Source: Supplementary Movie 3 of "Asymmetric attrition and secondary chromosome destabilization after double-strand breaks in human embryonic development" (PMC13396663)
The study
The authors inject Cas9 protein with a guide RNA into thawed, donated human zygotes at the two-pronuclear stage to cut a chosen chromosome site, then film the embryos and analyse the chromosome content of their individual cells.

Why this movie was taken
To follow DNA directly in one injected embryo, from the one-cell stage on day 1 until day 3. The guide used is not stated for this movie; the imaged embryos received one against Xp or one against 16q23.1 (with off-target sites on chromosomes 10 and 18). The single grey channel is a live DNA dye (SPY650-DNA, according to the text). Light-sheet imaging; each frame is a deconvolved maximum projection of a 200 µm stack with 2 µm steps, taken every 5–15 min. The movie joins three recording segments, so the view may jump. Cumulus cells around embryos are very bright, and some were digitally subtracted. Printed clock: 0.5 to 47.1 h. No scale bar is visible in the two frames seen.

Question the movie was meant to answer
How does the embryo's DNA behave during and between successive cell divisions after Cas9 injection, and when do the divisions occur?

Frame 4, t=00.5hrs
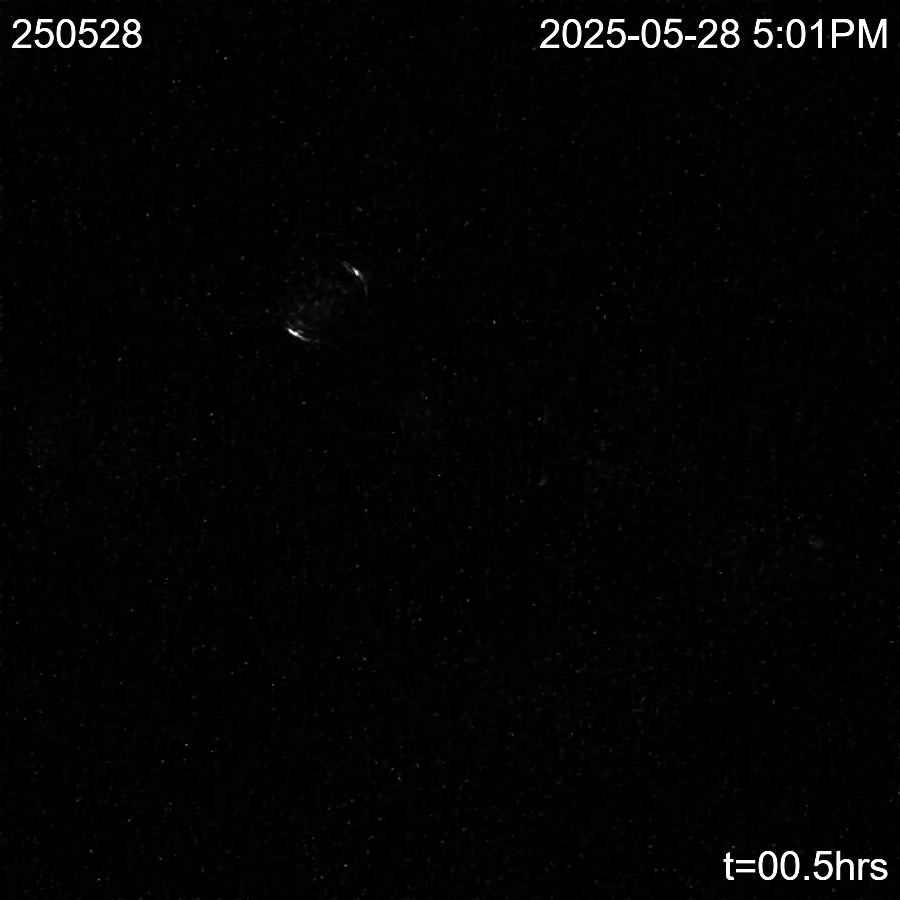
The system is a human zygote: one large cell holding a maternal and a paternal pronucleus, with polar bodies, the small by-products of the egg's meiosis, usually lying beneath the zona pellucida. Normally the pronuclei replicate their DNA, move together, lose their envelopes and condense their chromosomes onto the first mitotic spindle; later cleavages split the cytoplasm without growth, largely on maternal supplies. Here Cas9 and its guide RNA have been injected to cut a chosen chromosome site. If a break goes unrepaired, the fragment without a centromere cannot be pulled by the spindle and may lag or end up in a micronucleus, so the DNA dye tests whether divisions proceed and how cleanly chromosomes separate.

At this moment the embryo shows no condensed chromosomes or recognisable mitotic figure, which fits interphase on day 1 but does not prove it. Its own DNA signal is barely above noise, probably because the dye has only begun to enter and pronuclear chromatin is diffuse. The faint patch near the centre could be a pronucleus, but I cannot identify a pair. A chain of intensely stained clumps lay beside it up to 0.4 h; two facing arcs around grainy material have now replaced it, so they are most likely the residue of digital subtraction of very bright cumulus cells or a polar body, not a spindle.

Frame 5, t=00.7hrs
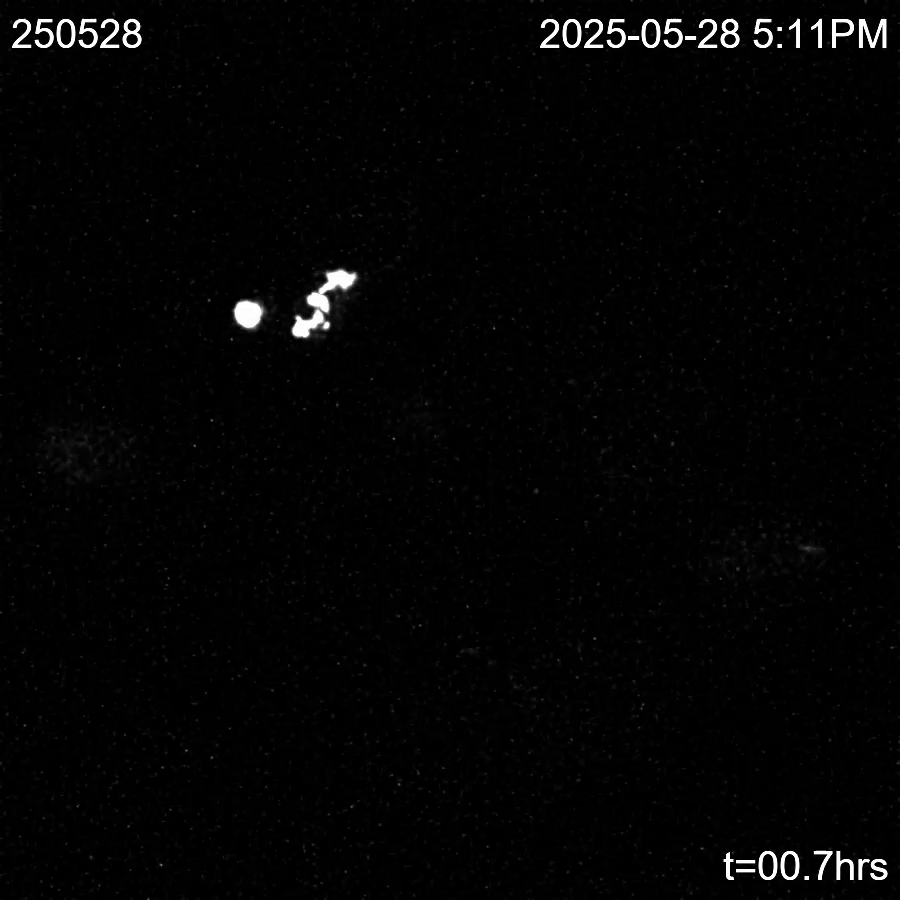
The zygote gives no clear sign of having entered mitosis. The chain of intensely stained clumps seen before 0.5 h is back in the same place, so it was only masked for one time point, and the arcs were its residue. A compact round mass has become visible next to it. Neither change is chromatin condensing or dividing.

Compact, inactive chromatin binds dye strongly, so the likeliest sources are polar bodies (round second, fragmented first) or attached cumulus cells, perhaps dying ones with leaky membranes. No spindle-like alignment or separation suggests zygotic chromosomes, and the clumps should not be read as Cas9-generated fragments.

The faint central and lateral patches persist with a small common shift, so they are probably real structures. The central one remains a possible pronucleus, with diffuse, weakly stained chromatin.

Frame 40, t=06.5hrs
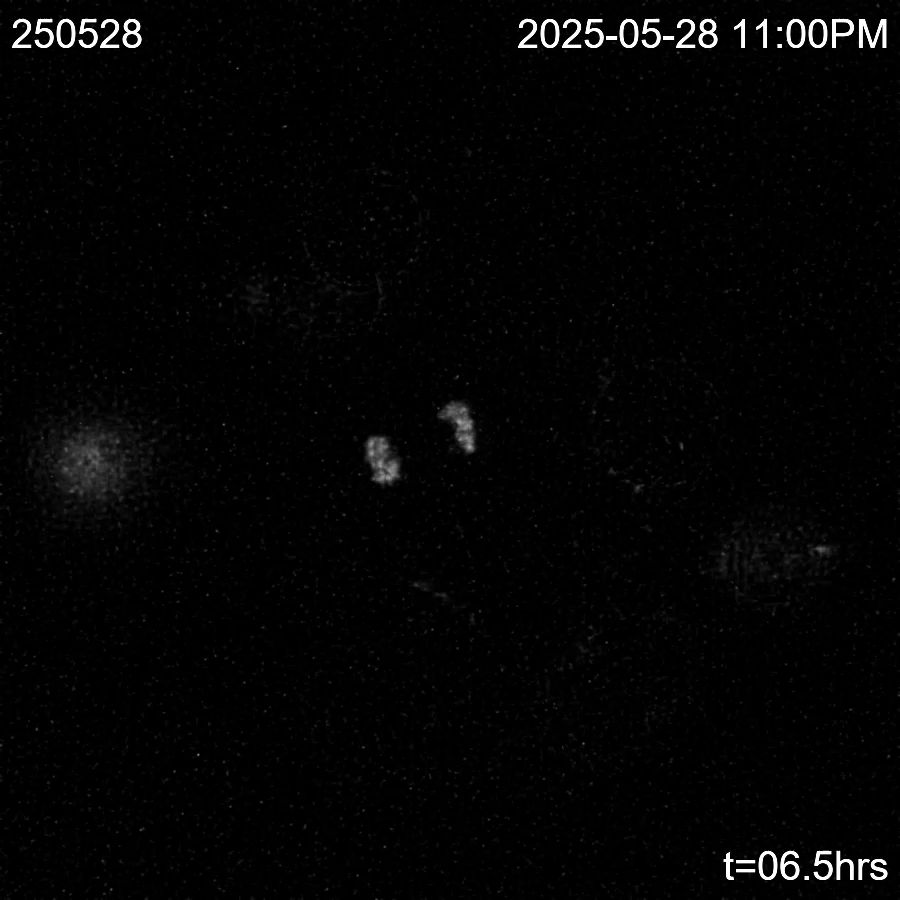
The zygote has gone through its first mitosis and segregated its chromosomes into two sets. The central patch was pronuclear chromatin: it strengthened as a diffuse area until 4.4 h, then condensed within ten minutes into a two-lobed mass, possibly the parental genomes still partly apart. By 4.9 h the spindle had gathered the chromosomes into a plate with projecting arms, which held until 6.0 h. At 6.2 h the sister sets had parted but were still joined along one side by trailing chromatin; by 6.4 h they were clear of each other. Condensation to anaphase thus took about 1.6 h, somewhat shorter than the roughly 135 min from pronuclear breakdown to anaphase reported for other human zygotes (PMC9643329).

I see no lasting bridge or lagging chromatin between the sets, but a small acentric fragment could lie within a mass or below detection, so this does not show that the Cas9 cut was repaired. Cytokinesis cannot be judged from DNA alone.

The clump chain gave way to arcs from 2.7 h, as expected if it was digitally subtracted. The round mass stayed beside the zygote until 6.4 h and is missing only now, so it may still be a polar body.

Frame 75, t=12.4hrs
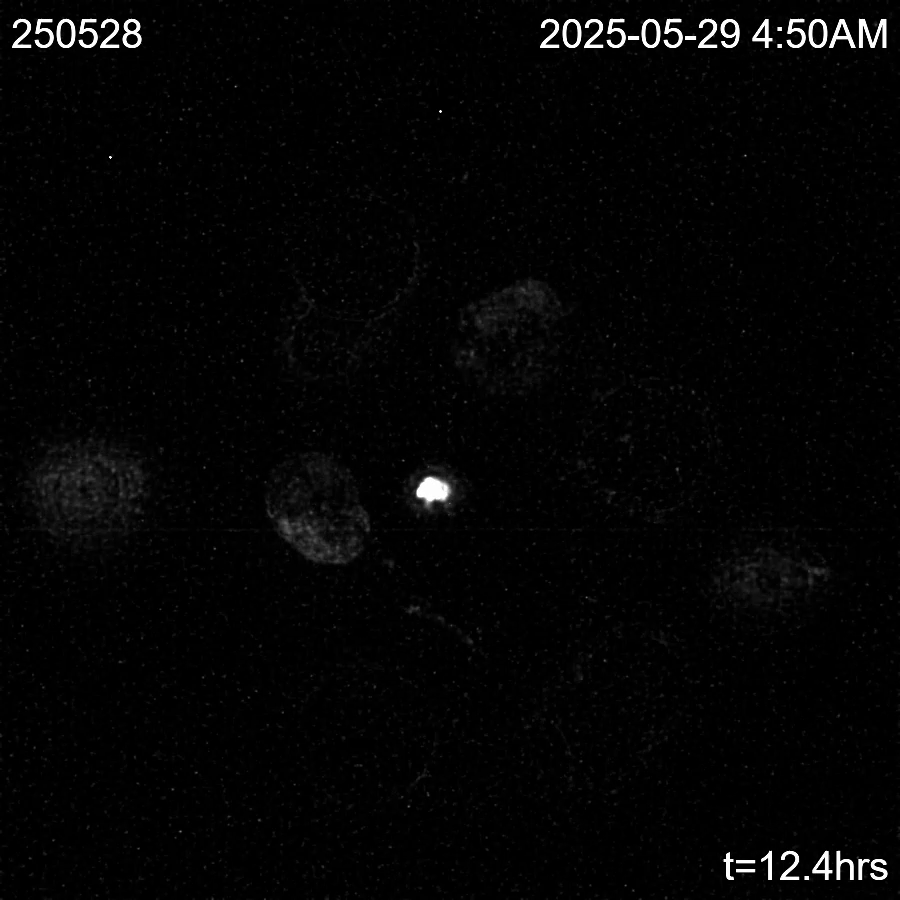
The embryo has left its first mitosis and is now in interphase with two daughter nuclei, most likely as a two-cell embryo, although the dye cannot show the membrane. By 7.5 h each compact chromosome set had become a round nucleus with netlike chromatin around dark spaces, possibly nucleolar precursor bodies, and the nuclei were far apart. They later lay closer together, probably as the blastomeres settled against each other and the embryo turned. The nuclei swelled until about 10 h, then changed little, probably as the reassembled envelopes imported maternal proteins and chromatin decondensed.

Some DNA probably lies outside both nuclei. A small speck appeared between them at 7.2 h and was followed to 8.0 h; a faint body in nearly the same place was seen again from 8.9 h up to now, close to one nucleus. A second faint body lay just off the other nucleus from about 8.5 to 10.9 h before overlapping it. Micronuclei holding fragments left behind at the first mitosis could look like this, but their anaphase origin was not seen, and polar-body debris is possible.

The intense mass moved inward from the embryo's edge to lie between the nuclei by 8 h, as a polar body settling into the cleavage furrow might.

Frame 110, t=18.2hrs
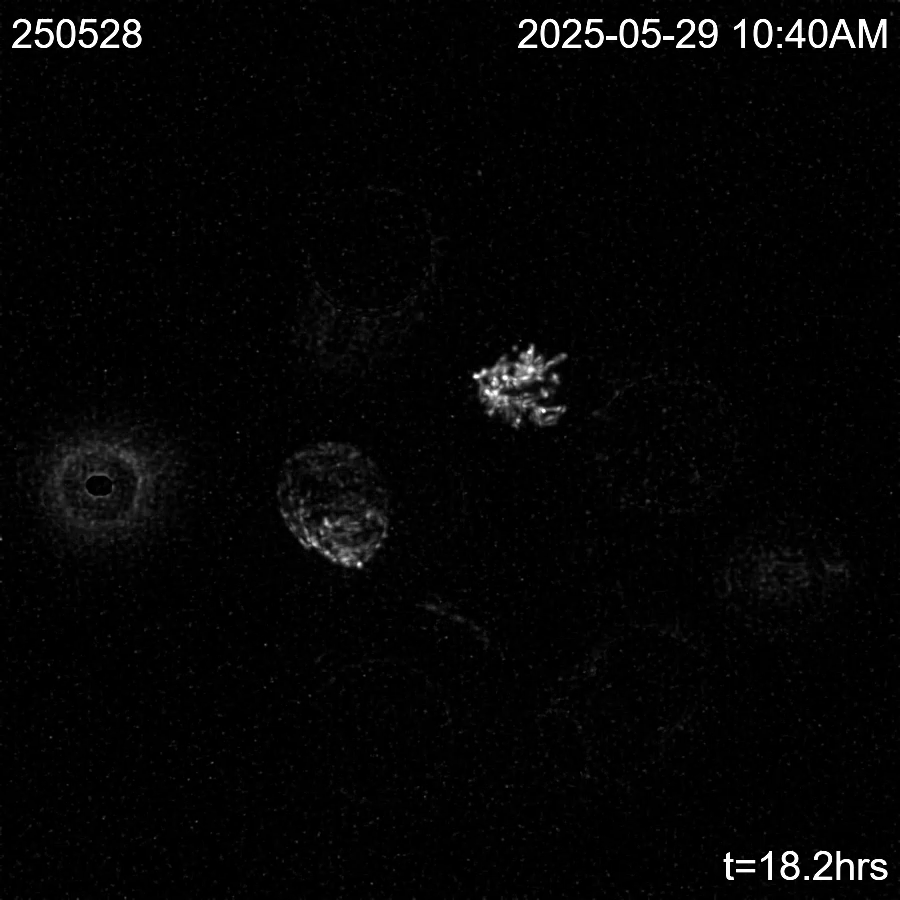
The two blastomeres are entering their second mitosis out of step. In the leading one, probably as condensin and cyclin-dependent kinase activity rose, netlike chromatin resolved from about 15.4 h into threads lining the nuclear periphery, and by 17.2 h it was in clear prophase. Its nucleus was still round at 18.0 h; ten minutes later the outline has gone and the chromosomes have drawn into a smaller cluster with projecting arms. This implies envelope breakdown and capture by a forming spindle, hence prometaphase, about 12 h after first anaphase.

The sister nucleus is only now showing distinct threads, still within a round outline, so it is in prophase. A lag like this is common in human embryos; a break-induced delay is possible but not shown.

The small body beside the lagging nucleus persisted in most frames from 12.4 h, which makes a micronucleus likely. Between 15.2 and 15.4 h it shrank to a sharp dot about twice as prominent, and from about 16.0 h it lay against that nucleus. This compaction came hours before the neighbouring nucleus condensed, but as threads first appeared in the leading cell; envelope failure, or membership of that cell, could explain it. The intense mass between the cells vanished abruptly after 14.7 h, more like digital removal than biology.

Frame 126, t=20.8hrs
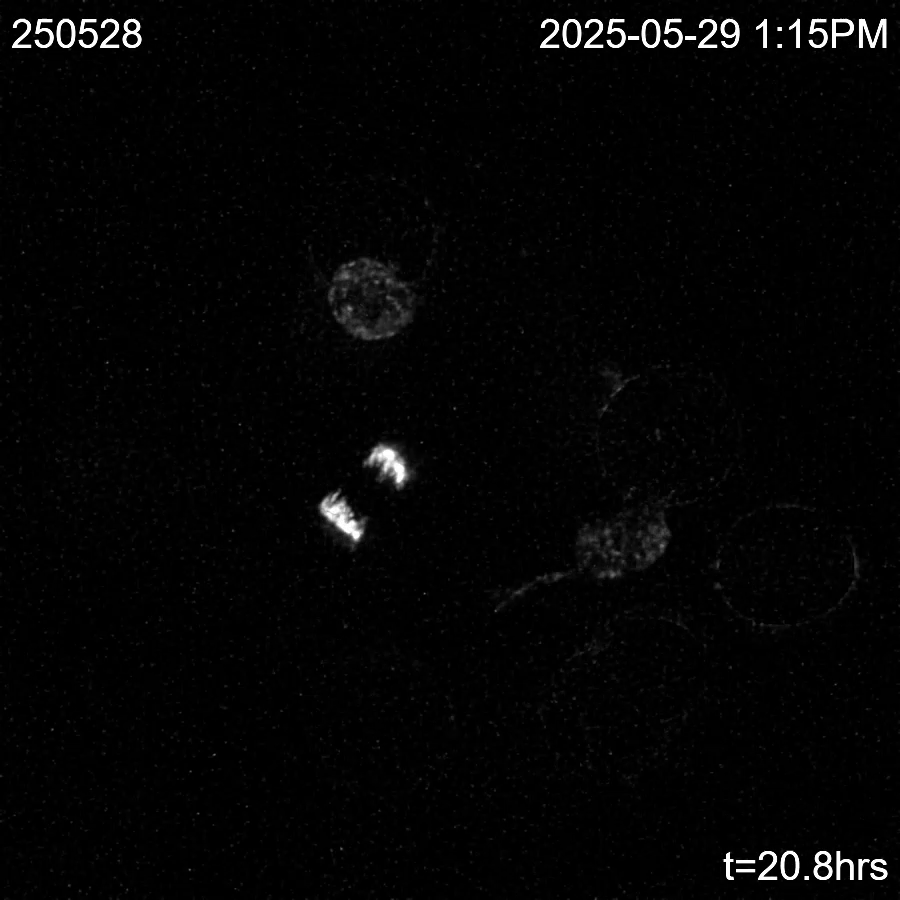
The lagging blastomere has caught up to anaphase, while the leading one has probably already finished its second mitosis, taking the embryo from two toward four cells. Until 19.0 h the leading cell's chromosomes stayed in a prometaphase cluster with long arms projecting, and the sister nucleus condensed into distinct late-prophase threads. The record then skips to 20.8 h. Two round, netlike nuclei now flank the leading cluster's former place, so they are most likely its daughters, although its anaphase was not filmed.

Two compact, parallel chromosome sets lie near the lagging nucleus's former position, implying envelope breakdown, spindle attachment and sister separation in under 1.8 h. No bridge or laggard is clear between them.

The condensed dot at that nucleus's edge was still present at 19.0 h, where it stood just clear of the prophase threads. It is the likely micronucleus seen since early in the two-cell stage, but the gap hides whether its DNA joined the spindle or was left behind. The strand beside one new nucleus does not point toward its presumed sister and is probably background. The intense mass reappeared from 18.4 to 18.7 h, confirming that it persisted and was being masked.

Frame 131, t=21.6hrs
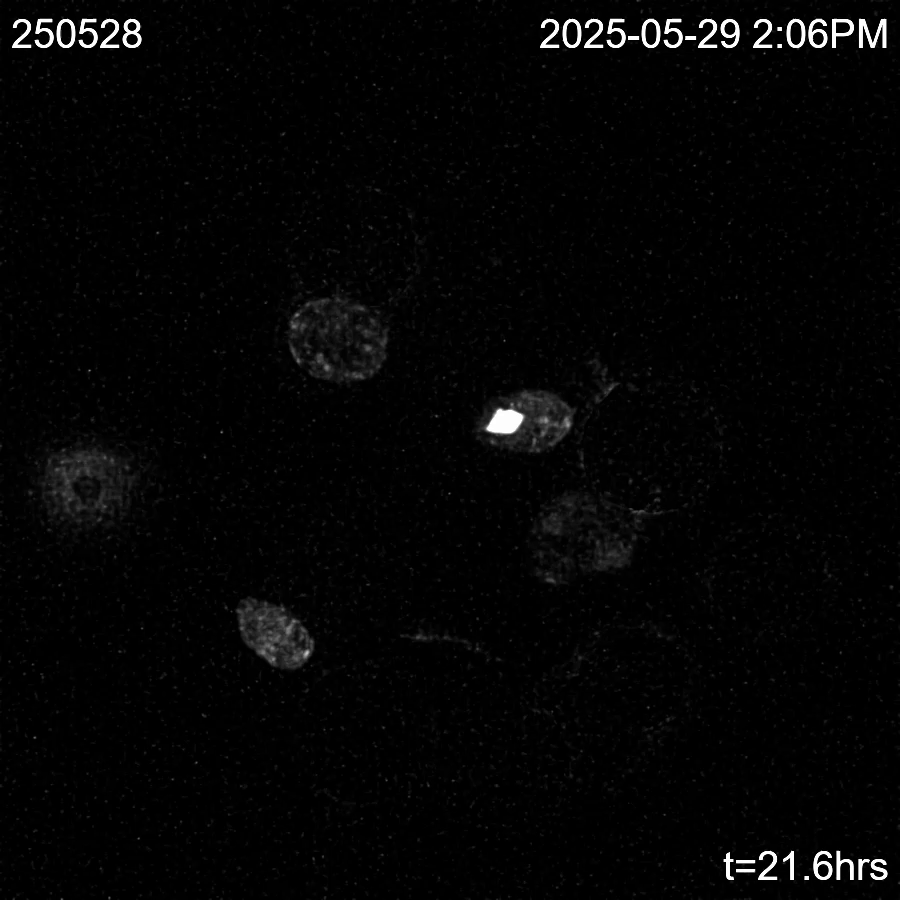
The lagging blastomere has completed chromosome segregation and rebuilt two nuclei, so the embryo now has four, which fits a four-cell stage. The sister sets moved apart nearly threefold within ten minutes, arms trailing toward each other, as expected if the spindle elongates in anaphase B. They then slowed, and by 21.1 h the arms had merged into rounded masses. Loss of condensin compaction and envelope reassembly probably explain why these have since become larger, smoother and dimmer.

The older pair is ahead: one nucleus has kept swelling, probably through nuclear import, while the other looks dim and lobed.

I see no bridge or separate micronucleus. One new nucleus carried a small pointed bulge, which may be lobulation around an outlying chromosome. The strand has come away from the older nucleus, supporting its reading as background. The saturated, sharp-edged patch over a new nucleus appeared within one frame and is probably unmasked overlying material, not chromatin condensing.

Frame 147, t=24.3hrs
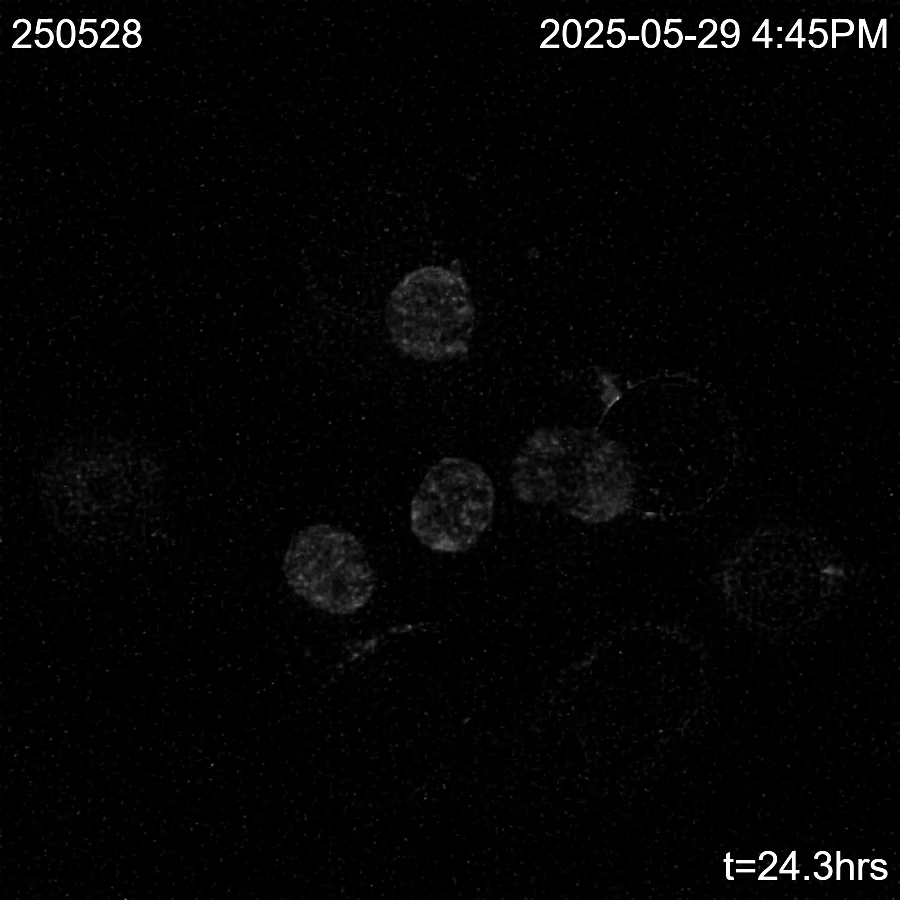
The embryo is in interphase of its third cell cycle, with no chromosome condensation in any nucleus. The two younger nuclei have swollen from compact ovals into rounded, finely netted nuclei, catching up with the clearer older one by about 23.5 h, after which growth levelled off. As after the first division, envelope import and chromatin decondensation probably drive this; replication is likely under way but not reported by the dye. These sisters also drew to less than half their former separation, probably through nuclear recentring and blastomeres settling together.

The dim older nucleus needs rereading: from 22.1 h it often appears as two adjoining bodies, so it may be deeply bilobed or two nuclei, perhaps from chromosomes enclosed separately after the unfilmed anaphase. Overlap in projection prevents a decision, so my count of four is provisional. Each body looks large for a micronucleus. The other older nucleus now bears small edge knobs, possibly blebs, but their shifting position makes this uncertain. Neither feature can be tied to the Cas9 cut.

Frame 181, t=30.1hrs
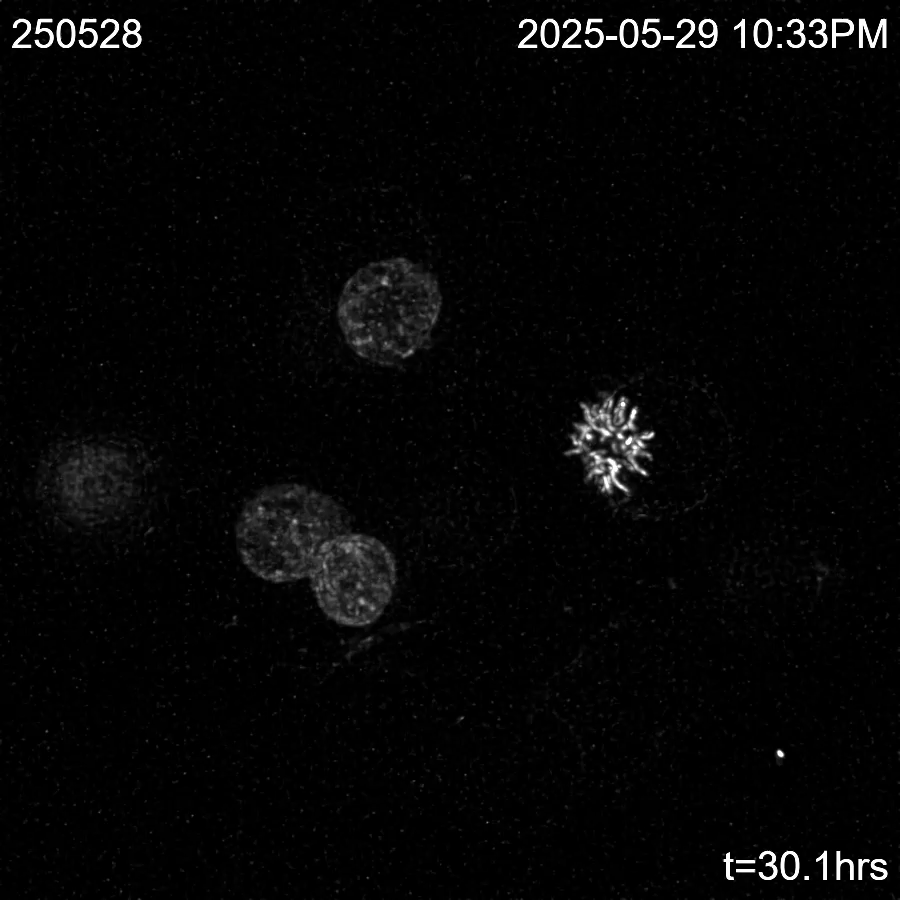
One blastomere has entered its third mitosis ahead of the rest. Its dim nucleus, seen as two and at times three adjoining bodies, was still in interphase at 29.0 h. At 29.1 h threads had resolved across all of it, so it was in prophase. After a gap in the record, at 30.1 h one rosette of short, intensely stained chromosomes with arms radiating around a darker centre has replaced it. This implies envelope breakdown within that hour, hence prometaphase; microtubules probably hold the chromosomes around a forming spindle viewed near its axis. About 12 h separate this from its presumed mother's prometaphase.

A single rosette suggests that the bodies shared one cytoplasm, which supports four blastomeres, with either a lobed nucleus or separate nuclei in that cell. No chromosome clearly lies outside the rosette; the remote new speck is probably debris.

The presumed sister shows more peripheral chromatin, possibly early prophase. The younger nuclei now overlap in projection but remain in interphase; one carried a paler side lobe around 25–26 h, so irregular nuclear shape is not confined to the leading cell.

